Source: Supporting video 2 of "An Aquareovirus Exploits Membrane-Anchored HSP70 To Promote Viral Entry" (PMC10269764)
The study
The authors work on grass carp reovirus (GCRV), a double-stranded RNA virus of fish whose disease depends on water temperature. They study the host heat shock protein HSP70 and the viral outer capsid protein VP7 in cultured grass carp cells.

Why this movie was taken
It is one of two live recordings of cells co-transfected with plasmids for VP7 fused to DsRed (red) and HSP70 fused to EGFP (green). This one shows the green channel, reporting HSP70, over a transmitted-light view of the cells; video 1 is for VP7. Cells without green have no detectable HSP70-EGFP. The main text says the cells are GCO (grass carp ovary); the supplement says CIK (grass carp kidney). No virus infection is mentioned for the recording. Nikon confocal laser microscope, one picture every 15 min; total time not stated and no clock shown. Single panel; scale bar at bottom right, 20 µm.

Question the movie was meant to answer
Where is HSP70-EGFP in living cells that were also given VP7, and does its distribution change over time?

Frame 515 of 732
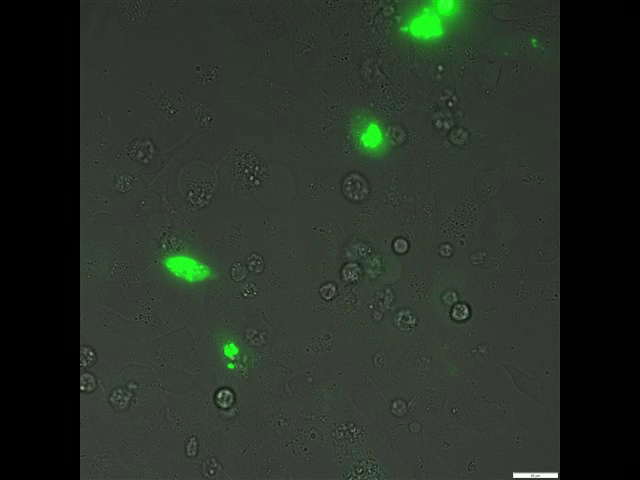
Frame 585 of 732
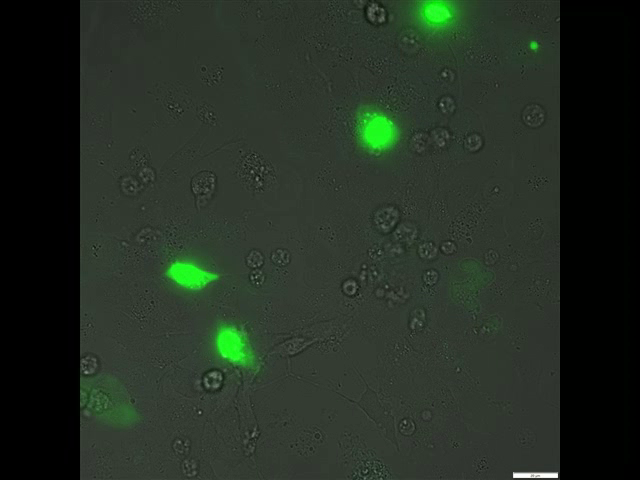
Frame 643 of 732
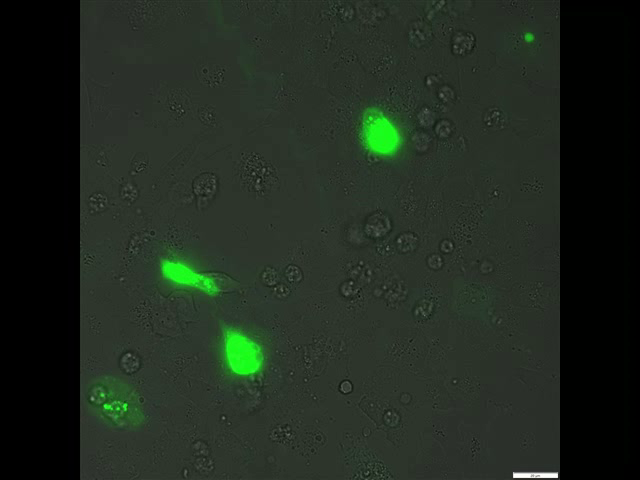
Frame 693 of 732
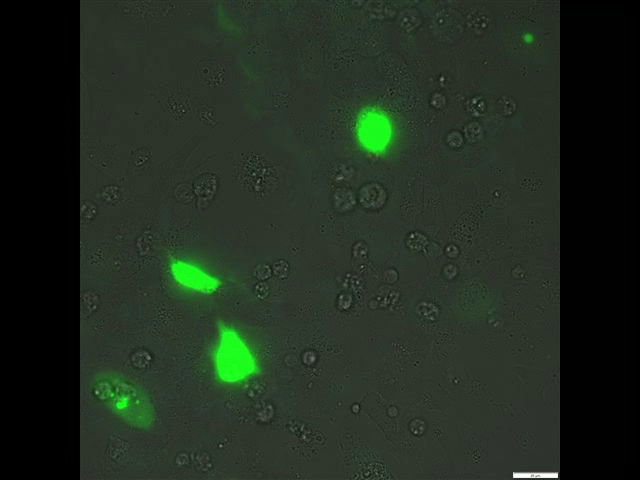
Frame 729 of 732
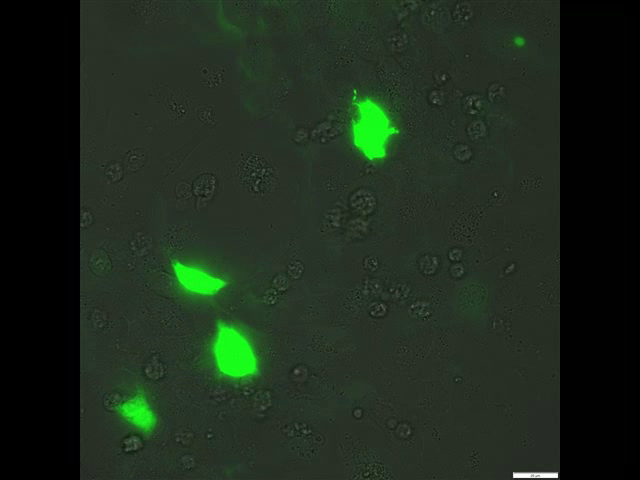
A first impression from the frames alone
HSP70-EGFP leaves clusters that VP7 keeps, in an unsaturated cell and before it contracts. Seen: this cell is smooth at 585, gains puncta by 643 and gathers them mostly into one clump by 693. The clump is gone a few pictures later while the cell is still broad, and the cell contracts only afterwards (729). Per the notes, VP7 stays dense in video 1 and total HSP70-EGFP rises only about a tenth at the step. Saturation and compaction therefore cannot explain the loss here. Known: HSP70 holds clients tightly in its ADP state and lets go on ATP exchange, so simple ATP loss should favour retention rather than release. Inference: candidates are regulated release, competition from newly exposed clients elsewhere, protease cleavage that frees EGFP from HSP70, or rupture of an enclosing compartment. Cleavage is not considered in the notes and would look the same.

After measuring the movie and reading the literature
Chaperone abruptly leaves viral protein clumps
In 9 of 12 followed fish cells making a tagged virus shell protein, the green signal of the helper protein HSP70 spread abruptly from clumps through the cell; in the cells where it could be measured, the viral clumps stayed, and some cells shrank only afterwards.

What is missing comes first. There is no EGFP-alone or HSP70-alone recording, death dye, blot or z-stack, so neither the cause nor the link to death is tested. All cells come from one field.

HSP70 is a chaperone that binds misfolded protein. Here its green-tagged form gathers on clumps of red-tagged VP7, as the source paper reports. The question is whether it then leaves them.

In the lower-left cell it does. The clump's share of green falls from 0.14 at frame 697 to 0.06 at 707, 0.01 at 713 and none at 717. The cell is broadest at 713 and contracts afterwards. The second movie shows the same field: the VP7 clump strengthens relative to the cell (1.6 to 2.3) while HSP70 at that spot halves (3.6 to 1.8). Against this, the clump core was clipped before the step and sharpness dips at 713. The clump remains absent at 717, when VP7 puncta are sharp. The loss takes two to three pictures and follows a slow decline.

I followed 12 clustered cells; 9 switch. In seven, the switch is the largest one-picture gain in bright green area (1.26-2.02 times) while VP7 area barely changes. Three do not step (at most 1.19). Actual emptying can be measured in 4 of the 9. The cleanest is a dim cell without clipping: HSP70 contrast at VP7 puncta falls from 20 to 1.6 in one picture while VP7 contrast rises from 68 to 93. The left-edge cell empties only partly. In the right-upper lower cell diffuse green rises one picture before the clumps vanish. In five cells clipping hides the clumps.

Contraction follows by area in 6 of 9 and is unresolved in 3, one with arms in the switch picture itself. In the two cells measured, green stays inside for many pictures and is lost later while VP7 remains, so in those two lysis did not cause the switch. That the cells are dying is inference.

Several causes fit. Joint loss from separate puncta favours a cell-wide change over rupture or ageing of one clump. Altered HSP70 binding and cleavage of the EGFP tag look the same here. The reader's argument that ATP loss favours holding agrees with the known cycle but is untested.

The paper says the proteins colocalise and fuse into bigger condensates. Fig 5D shows a cell without the abrupt step, and Fig 4H a fixed cell with both proteins punctate. The nearest paper opened is on herpesvirus chaperone foci, which Hsc70 leaves after heat shock. What remains new is spontaneous, abrupt loss in live cells with the client aggregate still there.

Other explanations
1. Cleavage freeing EGFP from HSP70 (about 25-30%). For: abrupt, soluble product. Untested; looks identical.
2. Altered HSP70 binding: nucleotide exchange, pH or ions (about 30%). For: ATP lowers HSP70's hold on a client (PMC5215751). Untested.
3. Competition from newly exposed clients (about 15%). For: signal becomes cell-wide. Against: no new localisation seen. Untested.
4. Aggregate ageing so that HSP70 no longer binds (about 10%). For: slow decline at 655-697. Against: all puncta of the centre-left cell lose HSP70 within one picture.
5. Rupture of an enclosing compartment (under 5%). Against: scattered puncta go together and VP7 does not scatter.
6. Focus, clipping or compaction (about 10% for the target, less for the centre-left cell, not excluded for the 5 clipped cells). Against: sharp VP7 puncta, broad cell, no clipping after release. For: sharpness falls at 713.
7. Relief of quenching or of energy transfer to DsRed may explain the extra total green (1.26-1.74x in the 7 area-step cells); clipping before the step confounds this.
8. New synthesis burying the clump: rejected in the target, where clump excess falls from about 20k to 2k units.
The percentages are judgement; they share out causes and the artefact option.

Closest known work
Nearest opened: PMC2752995. GFP-Hsc70 exchanges rapidly at herpesvirus chaperone foci, and after heat shock Hsc70 leaves them for viral replication compartments. Same: an Hsp70-family protein leaving quality-control foci when the cell's state changes. Different: nuclear, imposed heat, fixed cells, moves to another structure. Left as new: a spontaneous, abrupt loss followed in single live cells, with the client aggregate seen to persist.
PMC10269764 (source, opened): same cells; reports joint condensates only.
PMC5215751 (opened): HSP70 binds overexpressed TRIM32 bodies in an ATP-regulated cycle; no abrupt release or link to contraction.
PMC10454418 (opened): yeast Hsp70-GFP forms deposits that dissolve with Hsp104; a tag warning, and there the foci themselves go.
PMC3873573, PMC9562925, PMC12569246: search openings only, not opened. Stress-granule work there has HSP70 clearing the assembly; here the assembly outlasts HSP70. FRAP of Hsp70 on polyglutamine and SOD1 inclusions is recalled but was not found.

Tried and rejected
Lysis as the cause: green was retained after the switch. Misregistration: zero shift throughout. Repeated and blended frames: only distinct pictures compared. Exposure change: one brightfield jump at 389-391, just after the centre cell's switch; that cell counts only lightly. Bright-area step as a universal detector: it fails for the centre-left cell (largest step 211, not 217) and is weak in the target. Puncta contrast in the target has noisy medians (8.6 to 4.2); its maximum falls 78.6 to 16.9. Fixed-threshold area can be inflated by glow when green brightens, so the contraction order in the clipped cells is weaker than in the target and centre-left. Withdrawn from the first version: that Fig 5D supports the switch, and that release is well before membrane failure in general. Ten literature searches found no report of this sequence.

